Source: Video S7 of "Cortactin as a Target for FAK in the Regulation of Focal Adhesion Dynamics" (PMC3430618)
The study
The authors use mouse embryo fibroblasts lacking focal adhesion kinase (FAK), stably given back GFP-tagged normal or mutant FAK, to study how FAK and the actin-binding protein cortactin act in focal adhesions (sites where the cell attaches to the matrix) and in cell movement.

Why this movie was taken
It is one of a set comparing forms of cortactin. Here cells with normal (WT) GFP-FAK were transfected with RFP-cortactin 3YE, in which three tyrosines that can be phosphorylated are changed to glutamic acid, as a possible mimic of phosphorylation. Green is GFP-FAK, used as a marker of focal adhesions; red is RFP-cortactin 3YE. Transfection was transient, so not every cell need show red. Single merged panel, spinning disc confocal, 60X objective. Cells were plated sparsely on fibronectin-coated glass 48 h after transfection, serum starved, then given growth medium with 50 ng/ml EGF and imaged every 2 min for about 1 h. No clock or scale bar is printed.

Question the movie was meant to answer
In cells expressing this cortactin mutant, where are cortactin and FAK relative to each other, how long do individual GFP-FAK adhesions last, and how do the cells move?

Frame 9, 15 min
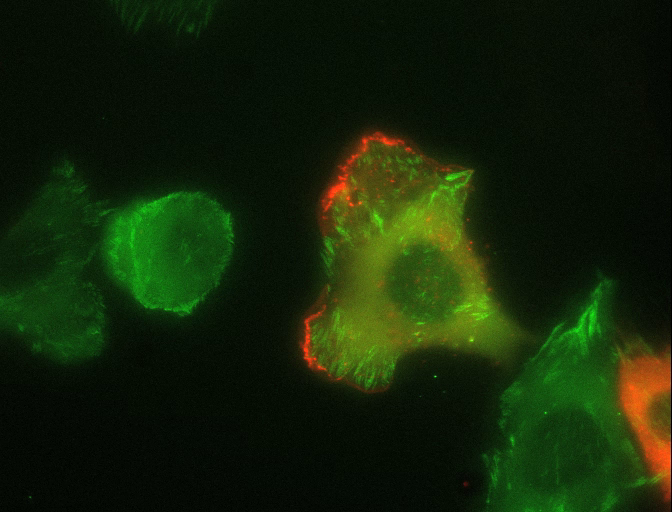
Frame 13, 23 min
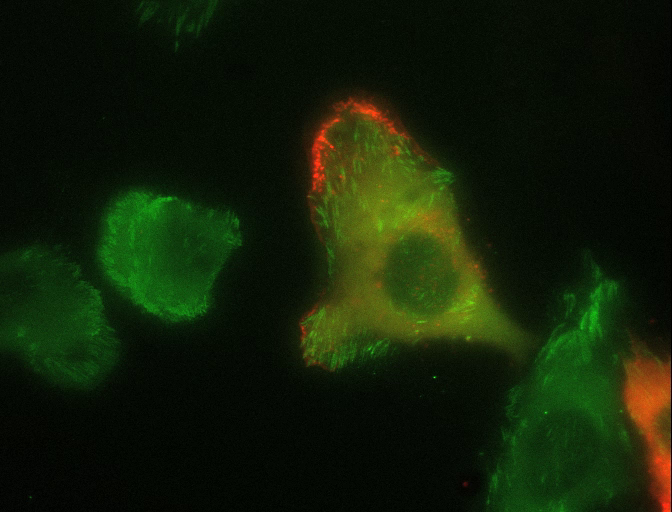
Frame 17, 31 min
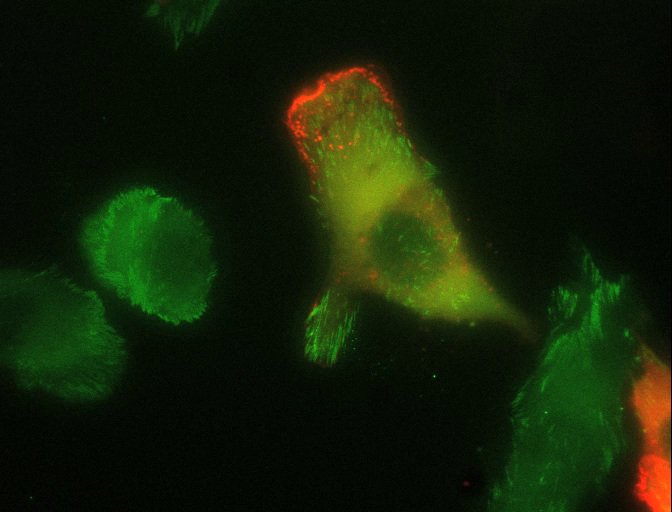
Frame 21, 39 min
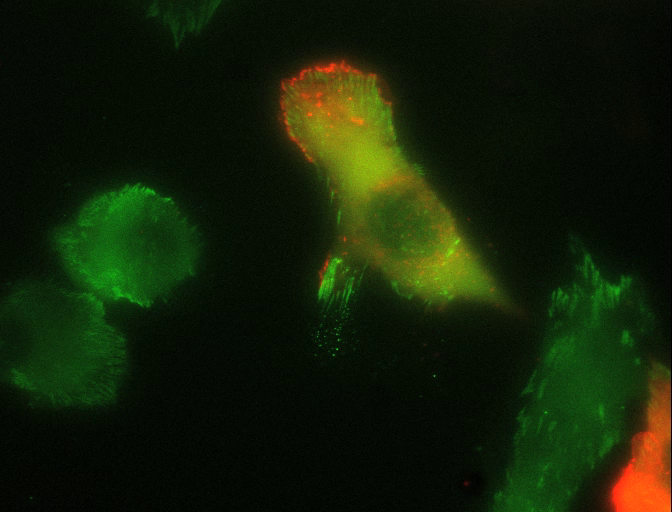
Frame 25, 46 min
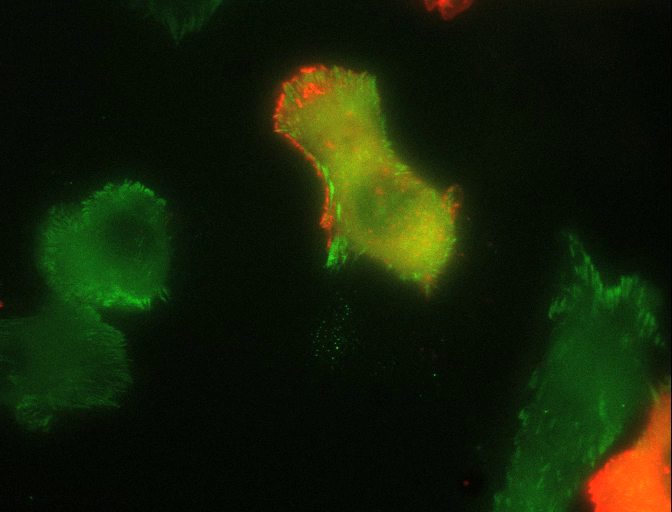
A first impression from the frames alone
A side-corner FAK cluster seems to slide inward for about 30 min, then stop and enlarge around the time of tail recoil. Seen: the corner cluster shifts steadily inward from about 15 min as the flank narrows, by a little under one nuclear diameter in total. From about 45 min a comb of FAK streaks near the end of that path stays almost still to 60 min and grows. Continuity between the sliding cluster and the comb around 41-48 min is probable but not certain at this sampling. Known: trailing and lateral adhesions can slide under contractile tension. Inference: release of the tail may change the direction or size of the load, turning a sliding adhesion into a stationary one. The notes treat the sliding and the later comb as separate events.

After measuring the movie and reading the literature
Sliding cell anchor brightens, then stops sliding
In one crawling cell, a group of anchoring sites slid inward for about half an hour while fading, then brightened and stopped within minutes of the nearby cell edge stalling and the tail snapping free; the brightening began before the snap, and the cause was not tested.

As a fibroblast narrows, adhesions on its flanks can be dragged inward. In Video S7 one group at the upper-right corner of the central cell does this clearly. Corrected against a dot on the glass, it moves about 57 pixels between 15 and 46 minutes and then nearly stops; a two-line fit breaks at frame 25.0. Kymographs show an unbroken ridge entering the later comb beside the nucleus. The link is likely but not certain: the signal is weakest at frames 21-23, trackers jumped there, and older streaks lay near the stopping place.

FAK contrast falls to about a quarter during the slide, is lowest at frame 22, recovers to frame 27 and then declines, so the comb does not grow to the end.

Whether tail recoil causes the switch cannot be tested here. Timing speaks against it as the single trigger. The tail is lost between frames 24 and 25, but FAK is already recovering at frame 23. Of three adhesion groups measured in this one cell, only the corner stops at recoil. The upper-right group slows earlier, at about frame 21. The left foot keeps sliding until frame 27.2, two to three frames later.

The local edge fits somewhat better. The corner edge stalls at frames 22-24 and then sweeps outward; the foot's margin stops at frames 27-28, when its adhesions stop. This makes two of three groups. The upper-right group fits poorly: it only slows, and its edge timing depends on threshold. The corner also slides for one to three frames after its edge stalls. I therefore favour, at about even odds, adhesions following their own edge and settling when it stalls. Force and actin were not imaged, so the driver, and which of edge or adhesion leads, are inference.

None of five other movies shows the whole sequence. Two show sliding on a receding flank. In S6 one track slows while the edge still recedes, without abrupt recoil, which weakens both readings; S3 has no clear stop. No second recoil was found.

The source paper's passages and Figures 2, 6, 8 and 9 report leading-edge adhesion lifetime, cortactin position and speed, not this event. The nearest paper opened, PMC4167701, shows that filopodial adhesions grow when an advancing edge overruns them; PMC11217342 shows sliding followed by disassembly. What is left is one example of a fading, sliding lateral adhesion that recovers as its edge reverses: a new case of a known kind, of modest interest.

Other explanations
(1) Tail release changes load and turns the slide into a stationary growing adhesion (first reader). For: corner stop coincides with recoil within one interval; the tail slipped slowly from f19, so gradual unloading is possible. Against: regrowth from f23 precedes recoil; the other two groups change before and after it. About 20%. (2) The adhesion stops first and holds the edge, or both respond to a shared change in contractility; order at 2 min sampling cannot decide, though the edge stall comes first at the corner. About 10%. (3) The slider faded out and the comb is a new or older adhesion: contrast minimum and old streaks allow it; unbroken ridge argues against. About 15%. (4) Focus, exposure, drift or cell thickening: background rises, but peak/local contrast doubles and neighbours do not change in step. About 5%. (5) A cortactin 3YE effect: not tested; red in the comb is near its ring and lower by f30-32.

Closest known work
Nearest, opened in passages: PMC4167701. Filopodia shaft beta3-integrin adhesions elongate when overrun by an advancing lamellipodium and widen when it pauses, in fibroblasts on fibronectin. Same: local edge movement goes with adhesion growth. Differs: leading-edge filopodia, no prior slide. PMC11217342 (passages): local contractility makes adhesions slide centripetally and disassemble; same slide with fading, no regrowth in the passages read. PMC8007706 (passages): sliding of mutant-integrin adhesions is arrested by coupling paxillin; molecular manipulation. PMC3312244 (opened): review, no matching passage. PMC7463699: opening only, FAK and cell rear. Left as new: one example of a lateral adhesion fading while it slides, then regaining FAK and stopping as its edge turns round.

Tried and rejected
Stage drift; global brightness or focus; front stall as the cause of arrest (front stops about f16, slide goes on to f25); simultaneous arrest of all groups at recoil (breaks f21.2, 25.0, 27.2). The earlier left-foot value of f26.3 is withdrawn because its window was cut off. Backward comb tracking and the lower S6 track jumped between adhesions and were not used.

